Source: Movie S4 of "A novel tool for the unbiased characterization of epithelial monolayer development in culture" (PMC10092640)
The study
The authors grow dissociated MDCK (dog kidney epithelial) cells on collagen-coated slides and examine the architecture of the cultures in three dimensions, including the apical-basal (height) axis, using image analysis software they wrote (ALAn), fixed time courses and live imaging.

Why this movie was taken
It is the lower-density member of a pair of live recordings made after seeding at different cell numbers; the other is at 600K. The movie title and main text give 400K (per square cm in the text), but the caption sentence says 200K, so the exact number is unsure. Membranes are marked with CellMask Orange, apparently shown dark on a light background. The single panel appears to be a side (XZ) view, although the caption does not say so. Confocal stacks with 1 µm z-spacing were taken every 10 min; playback is 10 frames per second. The black bar at upper right is presumably a scale bar; its length is not given.

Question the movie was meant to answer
How do the cells' shapes and their positions relative to the substrate and to each other change over the hours after seeding at this density?

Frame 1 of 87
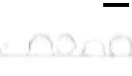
MDCK cells are kidney tubule epithelial cells that, after being dissociated into single cells, can rebuild a polarized sheet. From other work, integrins grip the collagen and let actin-driven protrusions flatten each cell. E-cadherin then joins neighbours laterally, while the contractile actomyosin cortex resists spreading and sets cell height. Free, lateral and basal surfaces eventually become distinct domains. The experiment asks how this proceeds when cells are seeded at the lower density, where each has some room to spread before neighbours confine it.

At the start the cells are still individuals, at an early stage of attachment. CellMask outlines four main profiles resting in one layer on the collagen, none stacked on another. One is almost a sphere touching the substrate over a narrow base, as expected when cortical tension still dominates adhesion. Its neighbours are domes with broader bases, and the lowest one flares outward at its foot, so spreading has probably begun and is not synchronous. Gaps separate most of the cells, and I see no shared, straight lateral border that would indicate a mature junction. The faint membrane signal along the substrate between cells could be thin lamellae, or just dye bound to the collagen. This single section cannot exclude contacts outside its plane.

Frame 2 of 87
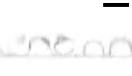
The cells are testing the collagen and the space around them with active surfaces, but in these 10 minutes none has flattened decisively. The clearest change is in the two neighbours at the left. The dome's side facing the sphere now slopes outward into a thin foot, so the gap between them almost closes at the substrate while staying open above. A new actin-driven protrusion probably extends that edge, and first contact may form there, although no shared lateral border is visible.

The near-spherical cell still rests on a narrow, curved underside, so cortical tension seems to keep resisting adhesion. Its upper membrane has thickened into an uneven cap, perhaps ruffles or folded reserve membrane, though a sloping surface cut obliquely would also look thick.

The lowest cell has lost its flared foot and is now a steep-sided dome of similar height, so the spreading I inferred earlier was probably a transient protrusion.

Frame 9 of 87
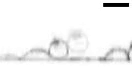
Adhesion and protrusion are now overcoming cortical tension, but only in some cells and not at the same time. The rightmost dome goes first: it loses about a third of its height in the first 30 minutes, then stays low and meets a neighbour along a dense membrane border. The left dome keeps most of its height for about 20 minutes, then sinks by nearly half over the next 40 while its base widens. Integrin anchorage and actin-driven edge extension probably outpace cortical contraction in both. CellMask is still loading, so all membranes darken and density alone does not yet show added membrane.

The near-spherical cell stays round even though the left dome has met its flank, supporting the predicted first contact. E-cadherin may be engaging there, but a mature junction is not shown. Tufts repeatedly project above its free surface, favouring ruffles or blebs over an oblique cut for the earlier cap.

Another round cell has appeared beside it, its underside above the collagen. It is probably a late settler or has drifted into this plane, perhaps held by its neighbour or resting on a thin cell. The smallest dome shrinks and vanishes, leaving only membrane along the substrate; it flattened or left the section.

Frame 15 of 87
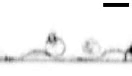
The cells are sorting into those that hold the collagen and those that do not. The left dome stays low, and over this hour its edge slopes under the near-spherical cell. That cell's underside lifts off the substrate, and it ends up perched partly on its neighbour's flank. The spread cell may be wedging beneath it with its protrusive edge, or a poorly anchored sphere may simply be riding up. A dense membrane patch at their contact could be early adhesion or overlapping membranes. The sphere's tuft fades, then returns as a two-pronged projection, so its cortex is still active despite the failed spreading.

The second round cell leaves the sphere's side within about 20 minutes, and a smaller round profile sits beside the right dome. If this is the same cell, my suggestion that its neighbour held it now looks weak.

At the right, the dome and its neighbour have an upright, dense shared border from base to shoulder, the best candidate yet for a lateral junction, though CellMask cannot show E-cadherin.

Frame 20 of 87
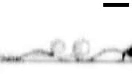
The anchored cells are claiming the collagen while the rounded ones remain mobile and unspread. Over these 50 minutes the right dome advances its free edge into the gap and ends in a dense foot, probably an actin-driven margin gripping through integrins. Its crown hardly lowers, so the cell is not simply flattening; volume may be drawn in from outside this section.

Its opposite side stays joined to its neighbour by the dense border, which tilts but never opens. That persistence strengthens the case for a lateral junction able to bear load while the other side moves.

The second round cell drifts away from the advancing dome and toward the first sphere. Its profile fills, then clears and enlarges, as expected if it also moves through the section. Dense membrane now lies beneath it, a possible foothold, but it has not spread.

The first sphere remains raised beside the left cell's persistent membrane patch, which favours a lasting contact. Its tuft fades, returns and disappears, though its smaller, hazier profile suggests the section now cuts nearer its edge.

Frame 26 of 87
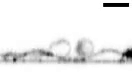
The anchored cells are building a low, nearly continuous layer while the two spheres still fail to join it. At the far left, membrane that lay flat on the collagen rises over this hour into a shallow profile that meets the left dome. This is probably a thin cell entering the section or thickening, and it leaves little free substrate there.

The first sphere returns to a wide, clear outline by midway, which supports the idea that the earlier haze came from cutting near its edge. Its ruffled crown persists, so its cortex remains active without spreading. Dense membrane now underlies both spheres along the substrate. I called this a possible foothold, but its breadth fits lamellae from cells beneath or beside them equally well. The second sphere gains a thick band on its flank facing the first, perhaps folded membrane or an obliquely cut surface.

The right dome's foot advances for about 20 minutes, then loses its density, so its grip or protrusion was transient. Its upright lateral border blurs only at the end, too late to call it lost.

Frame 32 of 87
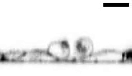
The anchored cells are consolidating their borders while both spheres appear to rearrange their membrane. The upright border at the right dome is sharp again from midway, so its earlier blur was not a loss and this candidate junction persists. At the far left, the thin cell now matches the left dome in height, and a slanted dense border separates them, probably a young lateral contact.

The first sphere's compact contact patch lengthens down its lower flank late in the hour, and its underside settles closer to the substrate. Its contact with the left dome may be extending, weakening the idea of simple exclusion, though it has not spread.

From about 40 minutes, a dense mass builds inward from that sphere's far shoulder, while the second sphere's flank band breaks into clumps that reach the interior. Endocytosed CellMask gathering in endosomes could explain both. Contact-deprived MDCK cells elsewhere store apical membrane in vacuolar compartments, another possibility; folded or obliquely cut surface remains a third.

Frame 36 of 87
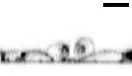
The anchored cells are tightening their lateral contacts while the right dome starts to undercut the second sphere. At the far left, the slanted border between the thin cell and the left dome darkens, then in the last 10 minutes steepens and reaches the collagen. This is what a growing lateral contact would look like, and it strengthens the young-junction reading.

Over the same 40 minutes the right dome's free edge slides beneath the second sphere as a long slope, so wedging beneath unspread neighbours may be a recurring outcome of faster spreading. The left dome does the reverse at the end: its edge pulls back to a dense foot, and the first sphere's clear interior now seems to reach the substrate, possibly a new chance to attach.

The second sphere's clumps compact into a round body away from its outline, favouring an internal compartment over surface folds. The first sphere's mass becomes an arch down its flank, which could be internal membrane, a deep fold or a small overlapping cell.

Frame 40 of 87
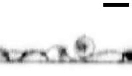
The first sphere is now gaining a foothold and joining the layer, so its earlier exclusion looks like delay, not permanent failure. In the first 20 minutes the left dome's edge draws back and steepens, and the sphere's clear body settles beside it as a broad dome on the collagen. Its far flank then slopes outward, ending in a thin foot. Retraction probably freed substrate for integrin adhesion and actin-driven spreading. The arch's outer limb merges with that flank, favouring surface membrane over an internal compartment, but the remaining mass could still be a fold or an overlapping cell.

The second sphere stays round. Its internal body breaks into clumps near one flank, weakening the single-compartment idea, and the right dome's slope beneath it shortens, so that undercutting was reversible.

The far-left thin cell's two borders tilt inward toward its base in the last 20 minutes. Its neighbours may be competing for its substrate while their contacts hold. The right dome's upright junction candidate persists.

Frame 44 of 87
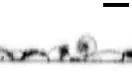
The layer is rearranging locally, and spreading stalls at its free edge. The first sphere, now a dome, keeps its base on the collagen, but within 20 minutes the thin foot on its far flank is lost. The flank membrane compacts into a dense, steep-sided block, probably a protrusion retracting because its grip failed. By the end an upright line connects this block to the substrate, with clear space beyond it. This makes a small overlapping cell more likely than a simple fold, so the foot I assigned to the dome may have belonged to that cell.

At the far left, the thin cell's outer border straightens and shifts toward the left dome, narrowing the cell, as if its neighbour were gaining ground. Dense membrane also spreads quickly over the left dome's near shoulder and persists there, possibly the thin cell overlapping it or apical membrane folding up.

The second sphere stays round above the right dome's edge. Dense membrane links its underside to the substrate, but it does not flatten. The right dome's upright border holds.

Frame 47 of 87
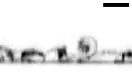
The cells at the left are trading curved, sloping flanks for upright lateral contacts. Within 20 minutes the left dome's slanted border with the thin cell becomes nearly vertical and its crown flattens, giving a box-like profile. Its base narrows without the cell rising, so this section shows reshaping under neighbour contact, perhaps with volume moving out of plane. The first sphere, now a dome, gains the substrate the left dome gives up, and their shared border shifts accordingly.

The dense block moves the same way. Its thin stalk blurs first, then its densest membrane descends along the dome's flank to the substrate, which supports a small neighbouring cell building a lateral contact.

The second sphere stays round and raised. The right dome's upright border holds, but a dense shelf appears beside its base from the second 10 minutes on. This could be a cryptic lamellipodium from the neighbour, extending under the dome, or the dome's own basal membrane.

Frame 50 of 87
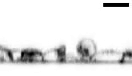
The second sphere is now engaging the collagen, after hours of hovering above it. Within 10 minutes dense membrane strands bridge its underside to the substrate, then the whole cell settles. By the end its lower flank flares into a small foot, while its body stays round and its internal clumps persist. Adhesion is probably pulling it down before cortical tension relaxes enough for spreading, though the strands could include membrane from cells below.

The dense block loses its spreading skirt and becomes a narrow column with a straight outer side and membrane spread along its height, which fits a small, laterally confined cell.

The left dome pushes a basal foot toward the thin cell, then largely withdraws it by the end, so that border is still contested at its base. Membrane now fills much of its near half, perhaps a lateral surface cut obliquely or an overlapping neighbour.

The right dome's basal shelf is gone within 20 minutes, and its border then leans inward at a dense base. This fits a short-lived cryptic lamellipodium, without proving it; the contact holds.

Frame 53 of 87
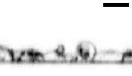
The contested bases are shifting again, and the small dense cell appears to be losing its hold on the collagen. Over 30 minutes the left dome pushes its base back under the thin cell: a foot appears, becomes dense by 20 minutes and stays. Its upright border is slanted again, so the box-like shape I described was not settled. The thin cell is now a wedge, broad above and narrow below, probably because its neighbours advance basally while upper contacts hold.

The small cell's column thins at its foot, then rounds into a little ring raised on a slender stalk, with the first dome's clear interior seemingly extending beneath it. This weakens my idea that it was building a lateral contact; undercutting, detachment or movement through the section could explain it.

The second sphere keeps settling: paired basal struts give way to a broader junction with the substrate and its crown lowers slightly, though it stays round. The right dome's border returns upright, still joined.

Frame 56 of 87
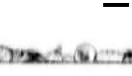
The second sphere has crossed from settling to spreading and now inserts between its neighbours as a dome. Its narrow foothold broadens within 20 minutes as the flank facing the small cell straightens and reaches the collagen, taking in the dense nub beside it. By the end both flanks meet the substrate nearly upright and the crown is slightly lower. Integrin adhesion is probably overcoming cortical tension. Its lower flanks are dense to about the height of the adjoining low cells, while the crown stays faint. This fits two apposed membranes below, an early lateral domain, and free surface above. The internal clumps fade and sit lower, perhaps with the cell body.

Between the first dome and the second sphere lies a low gap cell, its faint roof only about a third of the sphere's height. The small ring loses density and shrinks to a faint tuft, consistent with detachment or leaving the section. The upright border beneath it is probably where the first dome meets this gap cell, so it need not belong to the ring.

At the left, the thin cell's contested inner border breaks up, while the left dome's dense membrane fills down to the collagen and slopes toward the first dome. An overlapping cell moving through the section could also explain this. The right dome's border holds.

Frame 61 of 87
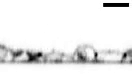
The cells are now marking the tops of their shared borders, a likely step toward defining a free surface above and lateral surfaces below. The right dome, now low and flat-roofed, meets a neighbour on each side. Where its roof meets the second sphere, membrane thickens over the last 30 minutes into a dense knob, and a similar one forms on its older border by 40 minutes. These sit where apical junctions assemble in other MDCK cultures, but CellMask cannot separate a junction from bunched membrane.

The second sphere stays tall and dome-shaped. Its flank toward the gap cell slopes outward by 40 minutes, then partly rounds again, so spreading is hesitant. Its internal clumps darken again at first, then lighten.

The ring's tuft fades within 10–20 minutes, but the upright border beneath it stays in place throughout, with a faint knob of its own. It therefore separates the first dome from the gap cell and did not go with the ring. Both cells remain low and faint.

At the left, a clear pocket opens between the dense masses, about twice as wide as the thin cell's earlier base. The thin cell may have regained collagen from the left dome, though overlapping cells could look the same.

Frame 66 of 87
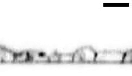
The cells are resolving into a low, continuous sheet with steep shared borders, and the second sphere is now part of it. From about 30 minutes, a dense border forms low on its flank toward the gap cell. By the end that border meets the collagen along a thin, slightly splayed base, and the gap cell's roof sharpens into a flat line joining it at about half the height of the sphere's crown. Both flanks now have lateral contact below a domed free surface. The sphere's internal clumps fade over the same period, through dispersal or leaving the section.

The first dome turns hazy while its border with the gap cell barely shifts, probably because the section now cuts near its edge. The right dome's knobs persist, favouring stable junctional sites, and its border with the second sphere leans only slightly, its base toward that cell.

At the left, the dense mass separates within 10 minutes into a steep border and a compact body, so I was probably wrong to treat it as one overlapping cell. The body stays suspended above the collagen for 40 minutes. It may be a vacuolar compartment, a trapped cell fragment or a membrane contact cut end-on.

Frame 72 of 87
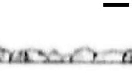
The left side of the sheet is remodelling its lateral contacts while the right side stays in place. The thin cell's outer border draws its membrane together, moves away and is a compact line by 40 minutes; its inner border follows part of the way, so the cell shifts more than it widens. The patch beside it separates as an oblique strand reaching toward the collagen, perhaps another cell's border or a surface cut at a slant.

The left dome's compact body fades from 20 minutes and by 30 stretches along the sloping roof, merging with it. This weakens the trapped-fragment idea and favours an apical fold or a surface contact; a vacuolar compartment fusing with the free surface would also fit, but one section cannot show fusion.

The first dome sharpens again into a low mound between the left dome and the gap cell. Its borders have held their places, so it is probably the same cell returning to clear view. The gap cell narrows by about a third and its roof blurs, as if the first dome and the second sphere were pressing in from both sides. The second sphere's border with it blurs midway, then returns dense, and the right dome's knobs hold, so contacts persist during this crowding.

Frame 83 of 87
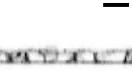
The cells are levelling into a sheet with flat free surfaces and steep lateral borders, the shape expected of a maturing epithelial monolayer. Over 110 minutes the second sphere's crown sinks gradually to its neighbours' height, while its border with the gap cell first goes diffuse near the base. That border regains density by 70 minutes, slants, and ends as a dense upright wall spanning nearly the full cell height. Growing cadherin adhesion probably extends the contact, while tension across the free surfaces flattens the domes.

The gap cell's roof rises nearly to the same level and its width roughly doubles, so its squeezing was reversible. The sheet thus levels from both directions, by tall cells sinking and a low one rising. The gap cell widens mainly late, as its border with the first dome moves back toward that cell. The first dome, until now a mound, gains upright sides late, with only a hazy tuft above its roof.

The right dome's knob blends into its straightening border in the last 20 minutes, weakening its reading as a fixed apical junction. Within the thin cell, the oblique strand condenses into a compact body, perhaps an internal compartment or obliquely cut contact.

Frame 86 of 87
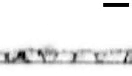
The sheet keeps its nearly level profile while cells renegotiate their bases, so reaching monolayer shape has not ended lateral remodelling. Over these 30 minutes the thin cell's compact body elongates toward its inner border and abuts it, while a slanting strand links it to the collagen by the end. That continuity makes my internal-compartment idea less likely and favours another cell's border or an obliquely cut contact. A narrow cell may be wedged between the two surfaces, though one section cannot show it.

From 20 minutes, the inner border splays a dense foot beneath the left dome, probably a cryptic protrusion. The left dome's opposite border, shared with the first dome, stays slanted and gains a dense upper knob, either an apical junction site or bunched membrane.

Between the gap cell and the second sphere, the basal flare is lost within 10 minutes, leaving a narrow upright wall. Cadherin adhesion probably holds such contacts while their bases shift. The right dome's two borders persist.

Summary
MDCK cells build a sheet by balancing integrin adhesion and actin-driven spreading against cortical tension, then extending cadherin-based contacts with neighbours. These mechanisms come from other work; CellMask shows only membrane. Times run from the start of recording, not from seeding.

At 0 h the cells were separate domes and a near-sphere on the collagen. By 1 h 20 min some had flattened, while others stayed round. By about 4 h low cells formed a nearly continuous layer with two spheres perched above it. The first sphere settled by 6 h 30 min, after its neighbour's edge withdrew. The second gained a foothold around 8 h 10 min, became a dome by 9 h 10 min, and had lateral borders on both sides by 10 h 50 min. A low cell in the gap between them stayed thin until late. The second sphere's crown sank level with its neighbours by 13 h 40 min, as the gap cell rose. At 14 h 10 min steep borders divided a nearly flat sheet about half the height of the tallest starting domes, though some borders were still shifting.

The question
The movie answers this partly. Separate rounded cells (frame 1) became a mixture of flattened and perched round cells (frames 9–44), then a single nearly level layer (frames 83–86). Spreading was asynchronous: early spreaders reached their low height within about an hour and a half and largely kept it. The sheet levelled because late cells came down to the collagen (frames 36–56) and then flattened, while the low gap cell rose (frames 53–86). Neighbours first met along slopes or overlaps, and later shared steep borders beneath a free surface. Some of those borders still slanted in frame 86.

The authors' 600K recording gives a contrast. After about 15 hours round cells there still sat above a low layer, and about 70% of that section stood higher than any cell top here at the end. Higher density is therefore associated with slower or blocked integration, but with one section at each density and an uncertain density here, this is only suggestive. One section also cannot show areas, volumes or out-of-plane movement, so some identities are inferred.

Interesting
1. Raised cells joined late. Neighbours slid beneath both spheres, yet each later reached the collagen (frames 15–56). Delayed integration could limit cell loss, and it may need free substrate, since raised cells persist at 600K. I am fairly confident of the descent, less so that neighbour retraction permitted it. Full-volume tracking of labelled cells, with Rac or integrin inhibition in neighbours, would test this.

2. Border bases moved while the upper contacts often held (frames 47–53 and 86). Cells may compete for substrate through cryptic lamellipodia beneath steadier junctions, as migrating MDCK sheets do (PMC8784505). My confidence is moderate, since oblique cuts can mimic feet. Mosaic LifeAct with E-cadherin and ZO-1 reporters would test it.

3. The second sphere carried membrane clumps internally from about 5 h, and they disappeared from view as it gained lateral contacts near 10 h 50 min (frames 32–66). They could be endocytosed dye. They could also be stored apical membrane: MDCK cells deprived of calcium internalize apical cargo into vacuolar compartments and deliver it to new contacts (PMC13547361). My confidence is low, because the cell also moved through the section. Podocalyxin and Rab11 reporters, with dye pulse-chase in full volumes, would distinguish these.

